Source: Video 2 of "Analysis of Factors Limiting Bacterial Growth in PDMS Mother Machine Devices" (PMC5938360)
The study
The authors grow E. coli in narrow dead-end channels moulded in PDMS (a "mother machine" chip) and measure cell size and doubling time in channels of different widths and lengths, compared with liquid culture. The cell at the closed end is called the mother cell.

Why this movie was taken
It is an example of one channel size, 0.9 µm wide and 20 µm long (printed on the frames), about 1.15 µm high. The strain, AJ5, carries tagRFP-T in place of leuB; the red fluorescence fills the cytoplasm. Grey is phase contrast, overlaid in a single panel. The channel lies horizontally; the flared end on the right appears to be its opening to the main channel, where M9 medium with glucose, casamino acids and 0.1% BSA flows constantly. Cells are kept at 28°C and had been in the chip for at least 14 h before imaging. The printed clock runs from 0 to 366 min in about 32 distinct frames, on average roughly 12 min apart. Scale bar 2 µm.

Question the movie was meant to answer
How do the bacteria in a channel of this size grow, divide and arrange themselves over several hours?

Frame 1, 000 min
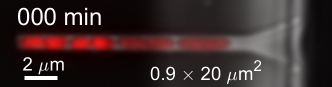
These *E. coli* grow in single file in a dead-end channel barely wider than a cell, so each rod can only elongate along the channel axis. In such devices, growth and division of the mother cell at the closed end push her descendants toward the opening, where flow carries them off. Fresh medium reaches the deeper cells mainly by diffusion past their neighbours, so the tight fit could limit nutrients or add friction. The movie tests whether cells here keep growing and dividing steadily over six hours.

At the start, the file fills about 12.5 µm from the closed end, leaving the stretch before the flared mouth empty. Cytoplasmic tagRFP-T outlines four units, each roughly 2.3–3.3 µm long, the third being the longest. The two innermost, including the mother's, are each pinched at midcell, so septation is under way. The second unit's pinch is the deeper, and the blur cannot show whether either pair of cytoplasms has separated. The third is dimmer overall, but its midcell dip is proportionally almost as deep as the mother's, so it too is probably constricting. The outermost looks undivided, so division is not synchronous.

The inner two units hold brighter tagRFP-T than the outer two. They may be close relatives that inherited similar protein levels, or slower-growing cells that dilute the protein less; one frame cannot distinguish these.

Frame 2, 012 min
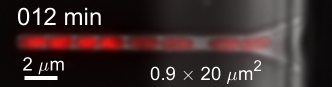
The file keeps growing toward the mouth while its cells divide. The mother's unit stays against the closed end, and the front advances about 2.5 µm, with its outer tip now in the flare. Elongation explains roughly two-thirds of that. The rest comes from widening spaces, mainly a gap of about 1 µm between the third and fourth units, so the outermost unit was not simply pushed by contact. It probably slid ahead through fluid movement or weak wall contact.

The third unit's tagRFP-T now splits into two bodies, consistent with FtsZ-guided septation closing at midcell. The fourth, which looked undivided, now has a midcell dip, so constriction became visible within 12 min. The inner pairs are also more clearly separated.

The outer units lengthened by nearly 20%, the inner ones by perhaps 5–10%, and the inner ones remain brighter. That modestly favours slower dilution deeper in the channel, but blurred edges make one interval weak evidence.

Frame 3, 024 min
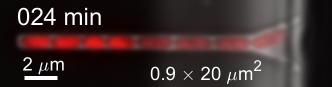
The file now moves outward as a loose train, with more than the mother's growth driving it. A space of only about 0.15 µm has opened between the mother and the closed end, although she lengthened only slightly. The whole file has probably slid a little, through fluid movement or weak wall adhesion, so her position isn't fixed. The cells behind the earlier 1 µm gap have nearly closed it: the sixth cell's outer end advanced about 1 µm, while the seventh's inner end moved only about 0.3 µm.

Eight separate tagRFP-T bodies now stand where four units began, consistent with septation finishing in the outermost pair too. The outermost cell tilts along one wall of the flare, as a rod can once the channel stops confining it sideways.

The outer four cells lengthened by roughly 10–15%, the inner four by about 0–10%, and the inner ones remain brighter. A second interval thus favours slower growth and dilution deeper in, though inherited differences are still possible.

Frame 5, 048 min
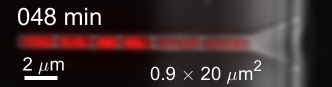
Growth is now pushing cells out of the channel, and two have left. The outermost cell went first, then the seventh, which had reached the flare. Each was probably swept off by the main-channel flow once it lost the walls' hold, though neither was caught leaving. The sixth cell's outer end advanced about 2.3 µm, nearly matched by lengthening of the six remaining cells. Spacings barely changed, so cells now mostly push one another. The mother sits almost against the closed end again, so the slide proposed earlier was small and temporary.

The fifth and sixth cells lengthened by about a quarter to a third in 24 min, the inner four by roughly 10–20%. The fifth now has a midcell dip and the sixth a slightly shallower one, so these sisters have probably begun constricting together. But growth doesn't fall steadily with depth: the third and fourth cells gained only about 10%, half as much as the mother and second cell beneath them. This step, matching the drop in tagRFP-T, fits a lineage difference better than a smooth nutrient gradient, though both could contribute.

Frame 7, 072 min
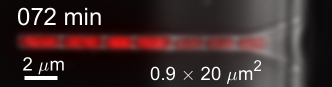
The outer cells have completed another generation while the inner four are still elongating. Both the fifth and sixth cells divided, each leaving two tagRFP-T bodies by 060 min. The sixth's outermost daughter, already in the flare, was gone by 072 min, probably carried off by flow. Three outer cells remain, with her sister now entering the flare.

The fifth and sixth cells, sisters from a split first visible at 012 min, divided about 48 min later. Such near-synchrony is common in sister bacteria that inherit similar size and cell-cycle state. The inner four separated at about the same time, the mother's pair perhaps slightly later, but none shows more than a very shallow dip. Their cycles are therefore already at least about 48–60 min and not yet near their end.

The outer lineages lengthened by about 30%, the inner four by roughly 10–18%, enough to explain nearly all of the fourth cell's 1.1 µm outward advance. The mother and second cell outgrew the third and fourth despite lying deeper, which again argues against depth-limited nutrients as the sole cause. Lower tagRFP-T persists across the outer cells' division, consistent with an inherited difference, faster dilution or both.

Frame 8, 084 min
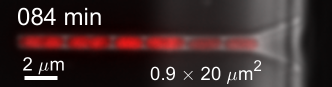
The mother cell is now probably preparing to divide, and so is the second cell. The mother's tagRFP-T has a clearer dip near midcell than at 072 min, as expected if FtsZ-guided constriction is narrowing the cytoplasm there, although uneven cytoplasmic filling could look similar in this blur. The second cell's dip has deepened too and is at least as strong. Neither has separated, so their cycles now exceed about 60–72 min, against roughly 48 min for the outer pair that divided by 060 min. The mother is therefore slow but still cycling.

Elongation still drives the file outward. The sixth cell's outer end advanced about 1.4 µm to the base of the flare, and cell lengthening accounts for most of that. The two outer cells grew by roughly 15–18%, the inner four by about 5–10%, so the dimmer lineage keeps its lead. The seventh cell, already entering the flare, is gone, probably carried off by flow after its neighbours pushed it out.

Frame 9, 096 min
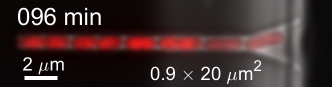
The mother and second cell are now well into septation, each with tagRFP-T narrowed or split into two lobes at midcell. FtsZ-guided constriction has evidently deepened in both, confirming the faint dips at 084 min, though the blur cannot show whether the cytoplasms are sealed off. They are probably sisters, from the innermost pair seen at the start, so their near-synchrony matches that of the outer pair. Their cycle has taken at least about 72 min.

Both lengthened by about 12%, nearly matching the outer two cells at 13–15%, so the dimmer lineage's lead has narrowed here. The deepest cell is therefore not starved of nutrients. The third cell barely elongated and shows no constriction, while its probable sister, the fourth, grew about 8%; such unequal growth in neighbours points to cell-to-cell variation more than depth.

Elongation accounts for most of the file's 1.5 µm advance, pushing the sixth cell into the flare, where it tilts as confinement ends.

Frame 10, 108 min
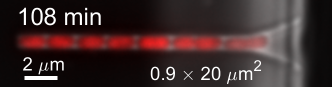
The mother and her probable sister have now divided almost together, refilling the closed end with four short cells. Each now forms two tagRFP-T bodies with a clear gap, as expected once septation seals midcell. Because the innermost pair reached a similar degree of separation between 012 and 024 min, this cycle took roughly 90 min, about twice the 48 min of the outer pair.

The fourth cell lengthened by about 12–14% and now has a distinct midcell dip, so it is probably constricting. It at least matched the dimmer fifth, which gained about 8–12%, so that lineage no longer clearly leads. The third cell, probable sister of the fourth, gained only about 5–7%, as slowly as in each earlier interval since 024 min, and is now much shorter. It is also the brightest, consistent with weak dilution of tagRFP-T. With growing cells on both sides, its slowness probably reflects its own physiology more than nutrient supply.

Growth and daughter separation moved the fifth cell about 1.5 µm into the flare. The sixth is gone, probably swept off by flow.

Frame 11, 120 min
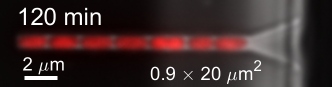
The slow third cell has begun to speed up, so its low growth rate was not fixed. It lengthened by about 10%, against roughly 5% per interval since 024 min, and now has a faint midcell tagRFP-T dip, which may be early constriction. Its cycle already exceeds about 108 min. It is still the brightest cell, as expected if dilution has only just picked up.

Its probable sister, the fourth, has split into two tagRFP-T bodies with a narrow gap, so septation is probably complete after roughly 110–120 min. The inner body is shorter by about a quarter, probably from off-centre division. Of the mother's and second cell's daughters, the outer pair lengthened by about 15% and the inner pair by 0–8%, though blur makes these small differences uncertain.

Elongation explains most of the 1.5 µm advance to the base of the flare. The fifth cell is gone, probably swept off by flow. With it the dimmer, initially faster lineage has left the channel, so position near the closed end, not growth rate, decided which lineage stayed.

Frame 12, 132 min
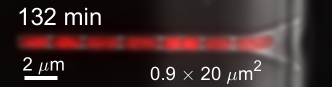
The slow, bright cell, originally third in the file, is now well into division. Its faint midcell dip has become two nearly equal, equally bright lobes of tagRFP-T, as expected when FtsZ-guided constriction splits the cytoplasm evenly, so that dip was a real early septum. A dim bridge remains, and the blur cannot show whether the septum has sealed. The cell lengthened by about 10–13% and trails its probable sister by about two frames, after a cycle already near or beyond 120 min. Its long slow growth therefore delayed division without blocking it.

That sister's daughters now stand clearly apart, supporting completed septation. The outer one, in the flare, is about a quarter to a third longer than the inner, the same ratio as at 120 min, so off-centre division alone can explain the difference.

The mother and her neighbour lengthened by only about 1–8%, the original second cell's daughters by roughly 10–12%. Elongation explains at least about 70% of the file's 1.6 µm advance. Widening spaces supply the rest, probably from new poles parting. No cell has left.

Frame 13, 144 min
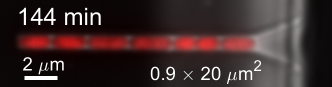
The slow, bright cell has now probably finished dividing. The dim cytoplasmic bridge seen at 132 min has narrowed to a clear notch between two separate tagRFP-T bodies, as expected once the septum seals and the new poles round up. Its own birth was visible to a similar degree at 000–012 min, so its cycle took roughly 130–145 min, the longest seen so far. Both daughters remain bright.

The shorter daughter of its probable sister lengthened by about 14%, as fast as most cells here, so its small size came more from off-centre division than from lasting slow growth. Her longer sister, last seen in the flare, is gone, probably swept off by flow.

Elongation explains nearly all of the remaining file's 1.4 µm advance. The mother barely lengthened and her neighbour gained about 8%, while the next two, probably the original second cell's daughters, gained 10–14%. The innermost pair is also brighter, as weaker dilution would predict. Growth now rises broadly toward the mouth, which fits nutrient limitation, but earlier intervals did not, so lineage variation remains plausible.

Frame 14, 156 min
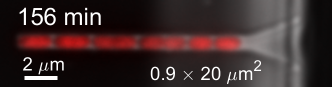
The once-slow bright lineage is now growing about as fast as its neighbours, so its low growth rate was not an inherited, lasting defect. Its two daughters lengthened by roughly 15% if measured to the middle of the gaps, somewhat less by their bodies alone, and are separated by a clearer gap, supporting the division inferred at 144 min. They remain bright, so tagRFP-T probably records past dilution more than current growth.

The two cells just inside them, probably the original second cell's daughters, gained about 10–15%. The outer one now has a midcell dip, probably early FtsZ-guided constriction about 48 min after its birth became visible, and its sister has a fainter dip. The mother and her neighbour gained only about 7–10% and show no clear septum. A second successive interval in which the innermost pair lags strengthens the case for a supply gradient, though cell-to-cell variation still contributes.

Elongation accounts for nearly all of the remaining file's 1.4 µm advance. The outermost cell, which stood at the base of the flare, is gone, probably pushed out and swept off by flow.

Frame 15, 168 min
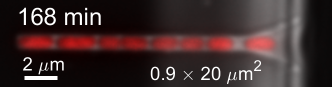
The original second cell's daughters, now third and fourth in the file, are dividing nearly together. The fourth has split into two tagRFP-T bodies, so the septum suspected at 156 min has probably closed, about 60 min after this cell's birth became visible at 108 min. Its sister now has a distinct dip slightly inward of midcell, confirming constriction about one frame behind. The mother and her neighbour, born at about the same time, still show no clear septum.

The mother and her neighbour lengthened by about 8–12%, against roughly 13–14% in the dividing pair. The dividing pair is also dimmer, as faster dilution would predict. Growth again rises slightly outward across these four, but the fifth cell gained less than 10% while its sister in the flare gained about 15%, so the gradient is imperfect.

Elongation explains about two-thirds of the outermost cell's 2 µm advance. Most of the rest is a new gap behind it, so it probably slid ahead once the flare loosened its wall contact.

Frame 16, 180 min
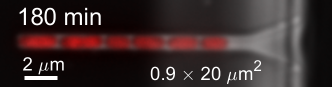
The original second cell's lineage has now completed another division, and it does most of the growing. The third cell, dipped at 168 min, has separated into two tagRFP-T bodies, so its septum has probably closed about 72 min after its birth became visible, one frame behind its sister. The inner daughter is shorter, as expected from the inward-placed constriction. The fourth cell's daughters are also more distinct, supporting their earlier separation.

The third cell's daughters together lengthened by nearly 20% and the fourth's by about 10–15%, while the mother and her neighbour gained about 7–10%. The neighbour has a shallow midcell dip, possibly early constriction; the mother still lacks a clear one. The innermost pair again lags, but growth does not keep rising to the mouth, so a simple supply gradient remains doubtful.

Elongation explains nearly all of the remaining file's 1.4 µm advance. Both bright cells ahead of it are gone, probably pushed out or slid into the flow. The once-slow lineage has thus left despite recovering, and every remaining cell descends from the original innermost pair.

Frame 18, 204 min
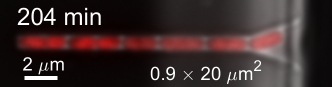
The mother and her neighbour have now begun dividing, about 84–96 min after their births became visible. The neighbour's tagRFP-T narrowed at midcell by 192 min and is now nearly two lobes. The mother's dip, only a hint at 192 min, is clearer but shallower than her neighbour's. Both lie slightly outward of the middle. FtsZ-guided constriction is probably under way in both, but the blur cannot show whether either septum has closed. Their near-synchrony again fits sisters, and their cycle is at least a third longer than the 60–72 min of the original second cell's daughters.

Both lengthened by about 20–25% in 24 min. The third and fourth cells gained roughly 35–40% and the outermost about 30–35%, but the fifth gained only a little more than the mother. Depth therefore still fails to predict growth cell by cell, although the innermost pair remains the slowest.

None of the outer four has clearly begun constricting. Elongation accounts for essentially all of the 3.3 µm advance, which pushed the outermost cell into the flare, where it tilts along one wall. No cell has left.

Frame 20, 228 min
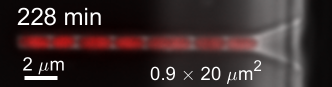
The mother and her neighbour have now divided, about 108–120 min after their births became visible. The neighbour's tagRFP-T had split by 216 min, and the mother's daughters stand apart by 228 min. Her outer daughter is shorter (about 1.2 against 1.5 µm), as expected from a slightly outward-placed constriction.

The fourth cell also divided, only about 48 min after its birth. Its shorter sister, the third, remains single with at most a faint dip. The third lengthened by about 30% and the fourth by about 40%, so the third is probably later because it was born smaller and grew a little more slowly, taking longer to reach division size. The mother and neighbour lineages gained roughly 20–30%, and their four daughters are brighter than the outer three cells, consistent with slower dilution.

Elongation explains about three-quarters of the fourth lineage's 3.3 µm advance; the spaces between newly parted poles supply most of the rest. The sixth cell was gone by 216 min. The fifth, then visibly constricted in the flare, followed by 228 min, probably carried off by flow.

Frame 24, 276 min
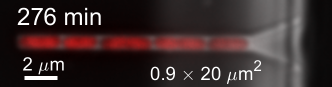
The file now shows its clearest outward rise in growth. Over 48 min the mother lengthened by more than a third, her sister and the third cell by about half, and the fourth by at least two-thirds. The third and fourth are sisters, and the fourth's tagRFP-T has dimmed relative to the third's, as faster dilution predicts. This strengthens the case for limited nutrient supply at depth, although inner growth sped up after 252 min, so supply cannot be the only influence.

The fifth cell constricted by 240 min and formed two bodies by 252, about 72 min after birth against 48 for its longer sister, supporting the idea that small birth size delayed it. The third and fourth cells now each have a shallow midcell dip, so these sisters have probably begun constricting about 60 min after birth; the mother and her sister show none.

Elongation explains nearly all of the fourth cell's 3.7 µm advance. The two outermost cells and the fifth's outer daughter were lost one by one, probably to flow; her inner sister remains.

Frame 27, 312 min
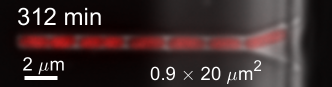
All four lineages kept growing, and divisions moved inward through the file. The fourth cell split into two tagRFP-T bodies by 288 min and its sister, the third, by 300, about 72 and 84 min after birth, so the shallow dips seen at 276 were real early septa. The fourth's inner daughter is shorter, consistent with an off-centre septum.

The mother and her sister now have midcell notches of similar depth, so FtsZ-guided constriction is probably under way in both, 84 min after birth. Hers was already faintly visible by 288–300 min, 60–72 min after birth. Her previous constriction first showed only after about 84–96 min, so she isn't progressively slowing and is probably cycling faster.

Over 36 min the inner pair lengthened by about a third, the outer two lineages by about half. The inner pair also remains brighter, as slower dilution predicts. This again fits limited supply at depth, or lineage differences.

Elongation explains nearly 90% of the front's 4.9 µm advance. The fifth cell's remaining inner daughter entered the flare by 288 min and was gone by 300, probably to flow; the fourth's outer daughter now tilts there.

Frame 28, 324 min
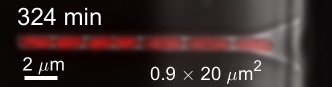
The mother has probably just divided again, about 96 min after her birth became visible. The midcell notch seen at 312 min is now a gap with only a faint trace of tagRFP-T, as expected once a septum seals and new poles form, though blur could hide a remaining bridge. Her previous cycle took 108–120 min, so after more than five hours she isn't slowing. Her length doubled in about 84 min over this cycle, against about 100 min in the one before. Her outer daughter is only slightly shorter (about 1.5 against 1.7 µm), so this septum lay close to her middle.

The mother's sister is more deeply constricted but not clearly split. She was the shorter one at birth, so her small delay again fits a size requirement for division.

Growth rises slightly outward again: roughly 10–13% in the innermost two lineages, 12–18% in the outer three cells, which stay dimmer. Elongation explains nearly 80% of the remaining file's 1.9 µm advance, and widening spaces between poles most of the rest. The fourth lineage's outer daughter is gone, probably to flow, and her shorter sister now occupies the flare.

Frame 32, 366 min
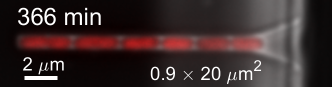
The mother is now among the fastest growers, so this stretch breaks the earlier outward rise. Over 42 min she and her outer daughter each lengthened by about 50–60%, matching the outermost remaining lineage at about 50%, while her sister's daughters gained only 25–40%. A simple depth-limited supply cannot explain that order; lineage and cell-cycle differences matter too. The slower pair also has the brightest tagRFP-T, as weaker dilution predicts.

The sister's split was clear by 336 min. The third lineage's outer daughter divided by 348 and her inner sister by about 360–366, roughly 48 and 60–66 min after birth. The mother has a dip close to her middle that deepened from 348 through 366 min, so she is probably constricting within about 40 min of her birth, earlier than in her previous cycles.

Elongation explains about 85% of the remaining file's 4.8 µm advance. The outermost cell and the outer daughter's two offspring are gone, probably to flow. By lineage, all six remaining cells descend from the mother that divided by 108 min, so the closed end determines which lineage persists.

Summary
*E. coli* in this closed channel act as a growing single file. Each rod elongates along the channel, septates near its middle and adds length that pushes the cells ahead outward; cells reaching the flare tilt and disappear, probably into the flow. Elongation explained most of the outward movement, with early sliding (012–024 min) and parting poles adding some.

The mother, or whichever daughter kept the closed end, visibly divided by 108, 228 and 324 min, after cycles of roughly 90, 108–120 and 96 min. Her length doubled in about 90, 100 and 85 min in those cycles and in about 60 min after 324 min. Other cells took from about 48 min (an outer pair, by 060 min) to 130–145 min (the slow third cell, by about 144 min). Sisters often divided within a frame or two of each other.

The initially faster, dimmer lineage had left by 120 min and the once-slow lineage by 180 min. By 366 min, all six cells descended from the mother that divided by 108 min. Position decided which lineage stayed.

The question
The movie answers this partly. It clearly shows arrangement: cells stay in single file, usually four to eight, and are lost from the open end (000, 084, 204, 366 min). It also shows sustained growth and division throughout, including three mother divisions (108, 228, 324 min), with no sign of progressive slowing.

Growth tended to rise toward the mouth: pooled over the movie, length doubled in roughly 90–100 min within 4 µm of the closed end, about 80 min at 4–8 µm and about 60 min beyond. The study's supplement gives about 72 min in liquid culture. This fits limited supply at depth but doesn't prove it. A few related lineages supply most of the data, the slow third cell lay in the middle of the file, and the mother matched the fastest cells by 366 min. One channel, blurred edges and roughly 12 min sampling leave rates and septum closure approximate.

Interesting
1. The original third cell grew steadily but slowly, about 5% per 12 min from 024 to 108 min, then sped up through 120–144 min and divided; its daughters kept pace with their neighbours. This could be a transient stress or an inherited load that was gradually diluted. I'm fairly sure of the slow growth and recovery, not of the cause. An SOS reporter and an aggregate marker, imaged every 2 min, would test it.

2. The mother sped up late (324–366 min) although she stayed at the closed end. In other work, the daughter that inherits the old pole tends to elongate more slowly (PMC11578582), so old-pole ageing could contribute to her earlier slowness, but her recovery argues against a one-way decline. One cell makes this tentative. Comparing mothers across many channels with their sisters, and varying channel length, would separate pole age from supply.

3. Slower cells tended to be brighter, the mother dimmed as she sped up, and the once-slow lineage stayed bright after recovering (156 min). In the companion movie of a shorter channel, the mother dimmed and later brightened again as her cycle lengthened from about 48 to 100 min, so bleaching alone is unlikely. tagRFP-T may carry a memory of past dilution, though expression could differ. Calibrated intensities and switching medium richness would test this.

